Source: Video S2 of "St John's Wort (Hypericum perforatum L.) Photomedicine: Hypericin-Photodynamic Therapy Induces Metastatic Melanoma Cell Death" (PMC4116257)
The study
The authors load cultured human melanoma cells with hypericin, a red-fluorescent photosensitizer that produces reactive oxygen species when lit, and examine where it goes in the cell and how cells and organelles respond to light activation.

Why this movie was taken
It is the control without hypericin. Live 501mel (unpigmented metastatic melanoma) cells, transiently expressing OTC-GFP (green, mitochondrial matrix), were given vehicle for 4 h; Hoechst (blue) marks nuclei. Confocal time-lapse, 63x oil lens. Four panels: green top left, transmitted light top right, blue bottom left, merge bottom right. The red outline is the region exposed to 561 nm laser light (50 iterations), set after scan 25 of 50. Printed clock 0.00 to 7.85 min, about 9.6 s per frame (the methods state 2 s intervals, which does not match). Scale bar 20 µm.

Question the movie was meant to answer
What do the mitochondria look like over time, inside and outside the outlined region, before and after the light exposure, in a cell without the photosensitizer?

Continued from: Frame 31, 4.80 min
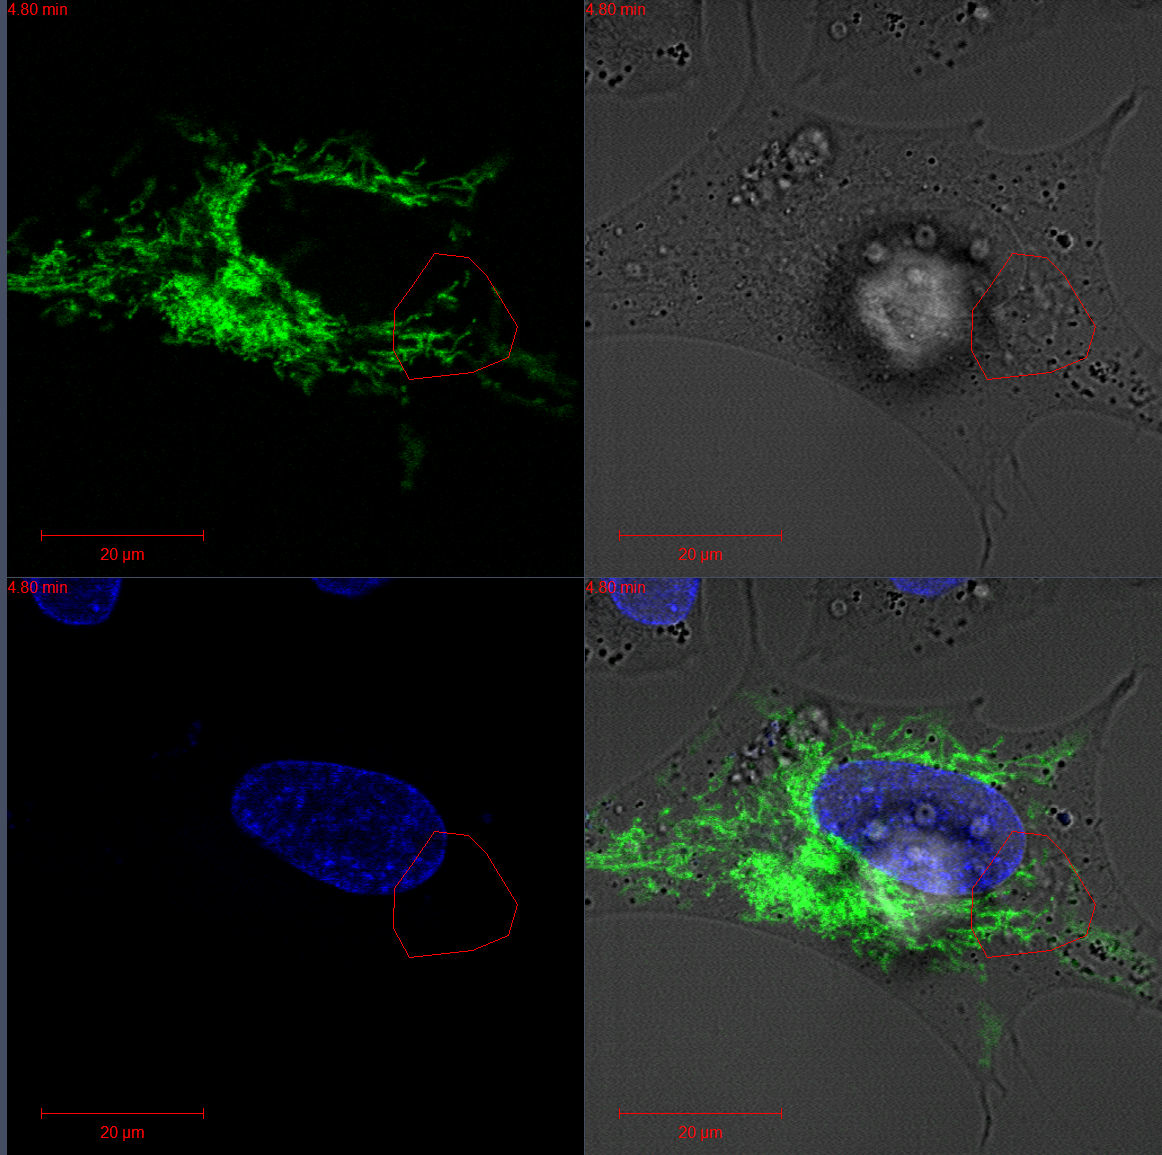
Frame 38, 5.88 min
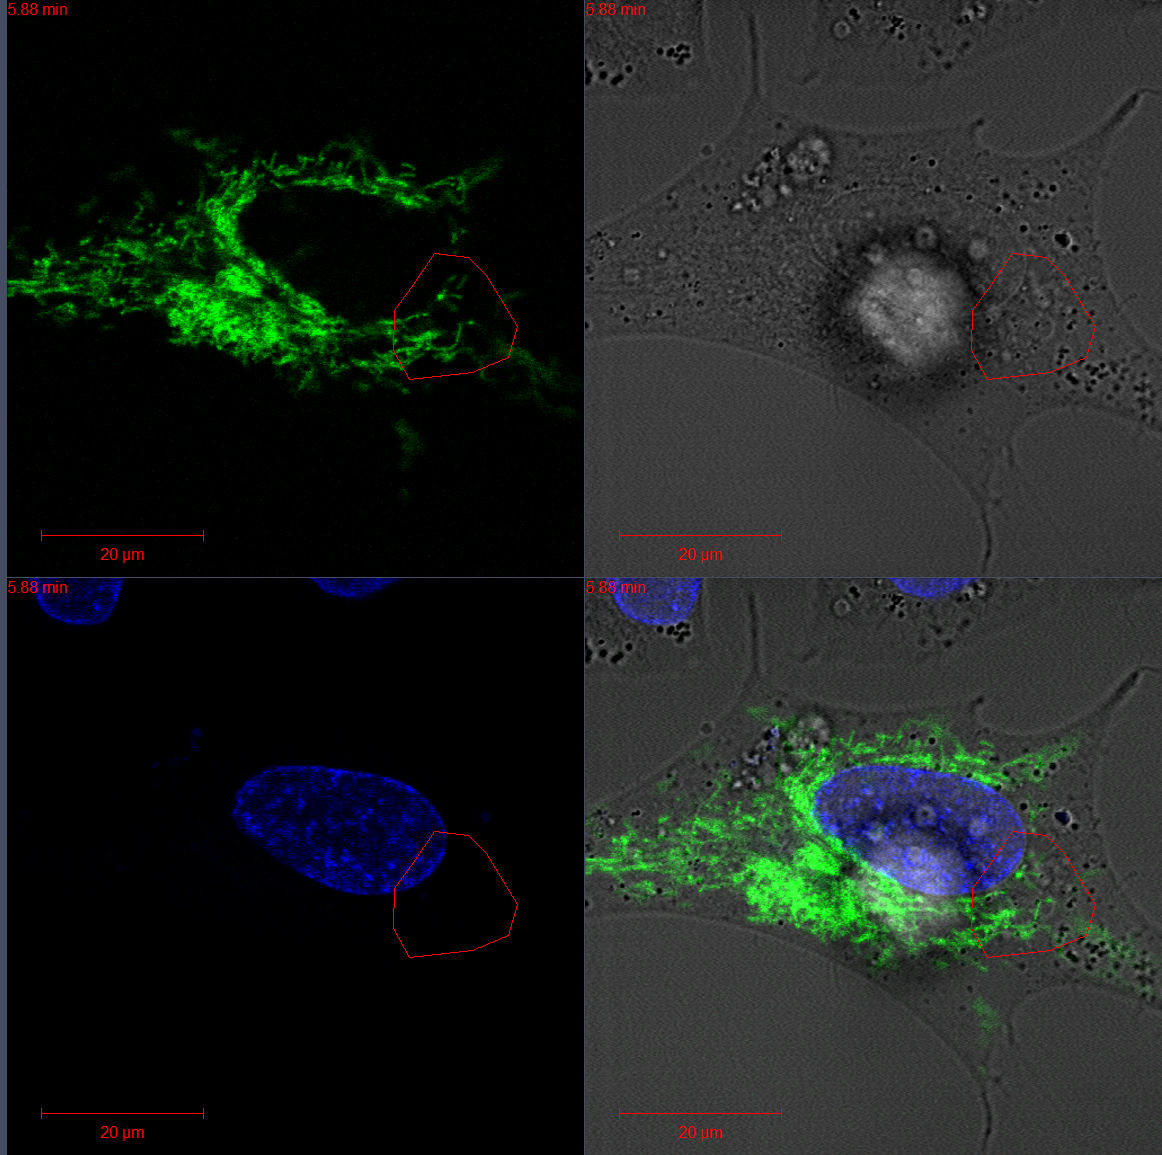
About two minutes after the likely 561 nm exposure, the cell still keeps OTC-GFP in tubular mitochondria inside the outline, so no delayed collapse of the network is appearing. The larger branched cluster still reaches outward from the cell body, with a curved tip turning up toward the short pieces near the nucleus. One of those pieces now looks like a compact bright spot with a short arm. It could be a fission fragment, a junction or a tubule seen end-on, and a single spot is not the widespread rounding expected from organelle damage.

The far-side fragments have nearly disappeared, but they were already fading before the light, and the unexposed mitochondrion in the slender process also remains blurred. Movement out of the focal plane probably explains both better than local photodamage. Outside, the mitochondria along the nuclear edge form a clearer, more continuous band, through repositioning or a higher slice.

The cell edge facing its neighbours has continued to withdraw, by roughly 2 µm since the last baseline scans, while the opposite edge holds its place. Actomyosin tension between anchored tips, or weakening adhesion, probably pulls it in. The movement began slightly before the exposure, and no blebs accompany it. The nucleus stays smooth.

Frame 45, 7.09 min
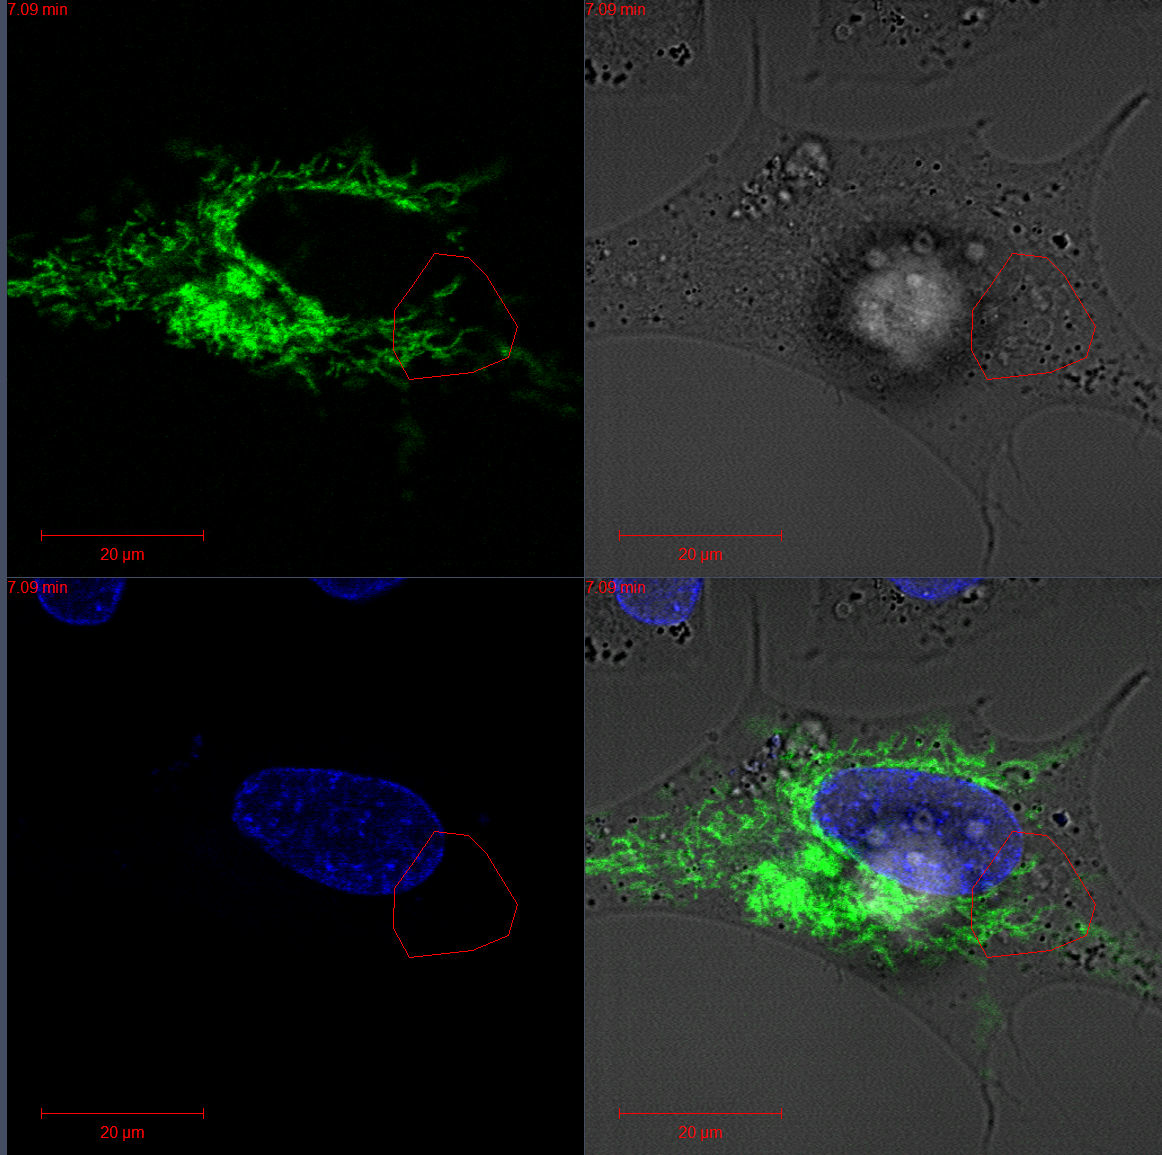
About three minutes after the likely 561 nm exposure, the cell is still remodelling tubular mitochondria inside the outline. The bright spot and its short arm near the nucleus have opened over the last minute into a narrow, elongated loop whose nearer end is the former spot. This weakens the idea that the spot was a rounded, damaged fragment: two tubule limbs meeting at a junction, or one limb first seen end-on, fits better. The larger branched cluster still reaches outward and ends in a curved tip that keeps changing angle, so the exposed mitochondria probably keep their attachment to microtubules and motors.

Unexposed mitochondria behave alike: at the far end of the nucleus, branching tubules that enclosed several compartments have drawn together into one loop, and the mitochondrion in the slender process remains faint and blurred. OTC-GFP stays in the matrix on both sides of the outline, and the nucleus remains smooth. Light without hypericin has produced no visible delayed mitochondrial injury so far, even though the cell edge facing its neighbours keeps withdrawing.

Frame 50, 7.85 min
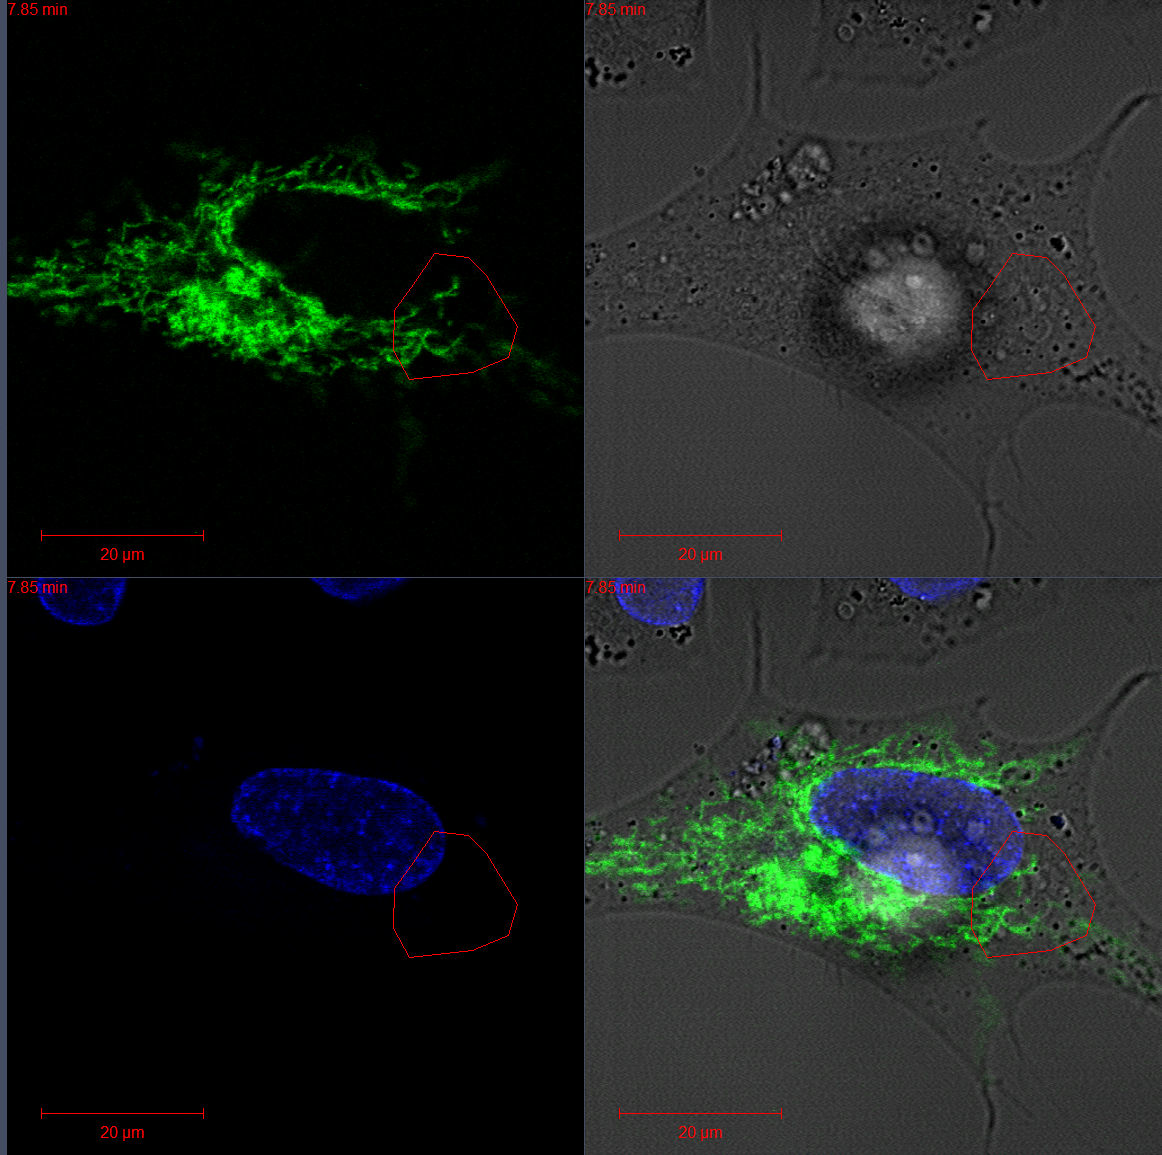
The cell ends the recording, nearly four minutes after the likely 561 nm exposure, still reshaping tubular mitochondria inside the outline. The elongated loop near the nucleus has folded nearly shut into a bent, bright-ended tubule as its two limbs came together. Reshaping without rounding or loss of marker fits a flexible tubule. The faint short piece just below it was already dimly present, so it probably moved into focus rather than breaking off now. The larger cluster has drawn into a more compact fork, probably through motor-driven movement or tension along the tubules.

Outside, the loop at the far end of the nucleus persists, and the perinuclear mass stays dense. Neither region shows general swelling, rounding or marker release, and the nucleus stays smooth. The edge facing the neighbouring cells has almost stopped withdrawing, after pulling in by roughly 2 to 4 µm. In this cell, light without hypericin therefore caused no visible mitochondrial injury over this period, though depolarization, mild oxidation or later effects remain untested.

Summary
This melanoma cell keeps its mitochondria as a tubular network, dense on one side of the nucleus and sparse in the thin processes. In such cells, microtubule motors, fusion and fission continually reshape this network. OTC-GFP stayed in the matrix throughout, reporting shape and retention rather than membrane potential.

From 0:00 to 3.69 min, before the targeted light, tubules inside the outline formed an arch, a narrow loop and a fork. In the slender process, a mitochondrion folded its side branch into a loop by 1.37 min, almost met a tubule from the cell body at 2.30, was about 2 µm from it again at 2.60, and was fainter and blurred by 3.69.

The 561 nm exposure probably fell just after 3.69 min, where that scan carries an event mark and the clock skips. From 4.80 to 7.85 min the exposed tubules kept bending, looping and turning without general rounding, swelling or marker release. The thin-process mitochondria stayed blurred, a fading that began before the light. The nucleus stayed smooth and uncondensed, while the cell edge facing its neighbours withdrew by 2 to 4 µm.

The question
In this cell without hypericin, mitochondria remained tubular and mobile inside and outside the outline, before and after light. The movie answers this clearly for overall shape, but only partly for individual mitochondria. Frames at 0:00, 1.68 and 3.69 min give the baseline; 5.88 and 7.85 min show slender, branched tubules persisting in the exposed region. In the companion movie with hypericin, exposed tubules rounded within about 45 s, so the lack of rounding here is informative.

Exposed tubules became fewer toward the far side, but most of that loss came before the light, the region's signal did not step down afterward, and unexposed processes faded too, so movement or focus drift probably explains it. The exposure time is inferred, only one cell is shown, and depolarization, mild oxidation or effects beyond four minutes would be missed.

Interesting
1. The cell edge facing its neighbours first holds or spreads, then from about 3.2 min pulls in by 2 to 4 µm as concave arcs between anchored tips, while the neighbouring cells shift by less than about 1 µm. The withdrawal starts just before the light, but most follows it, so a contribution from light is not excluded. Contractile tension or loss of adhesion could cause it. Confidence is fairly high in the movement, low in its cause. Unlit cells, and membrane and actin labels with and without a myosin II inhibitor, would test it.

2. The nucleus withdraws its end from the outline by about 2 µm, mostly before the light, and its optical section shrinks by about 15% while its long axis keeps its direction. In-plane rotation is therefore unlikely; a higher slice, tilting or reshaping by cytoskeletal forces could explain it. Confidence in the change is moderate to high, in its cause low. Three-dimensional nuclear tracking with microtubule or actin perturbation would help.

3. A few faint Hoechst-channel spots lie among the bright vesicles beyond the nucleus and shift with them. Lysosomes may be trapping the dye or holding autofluorescent material. Confidence in the location is moderate, in its identity low. Unstained cells and a lysosomal marker would separate these, and could show whether hypericin enters the same vesicles.

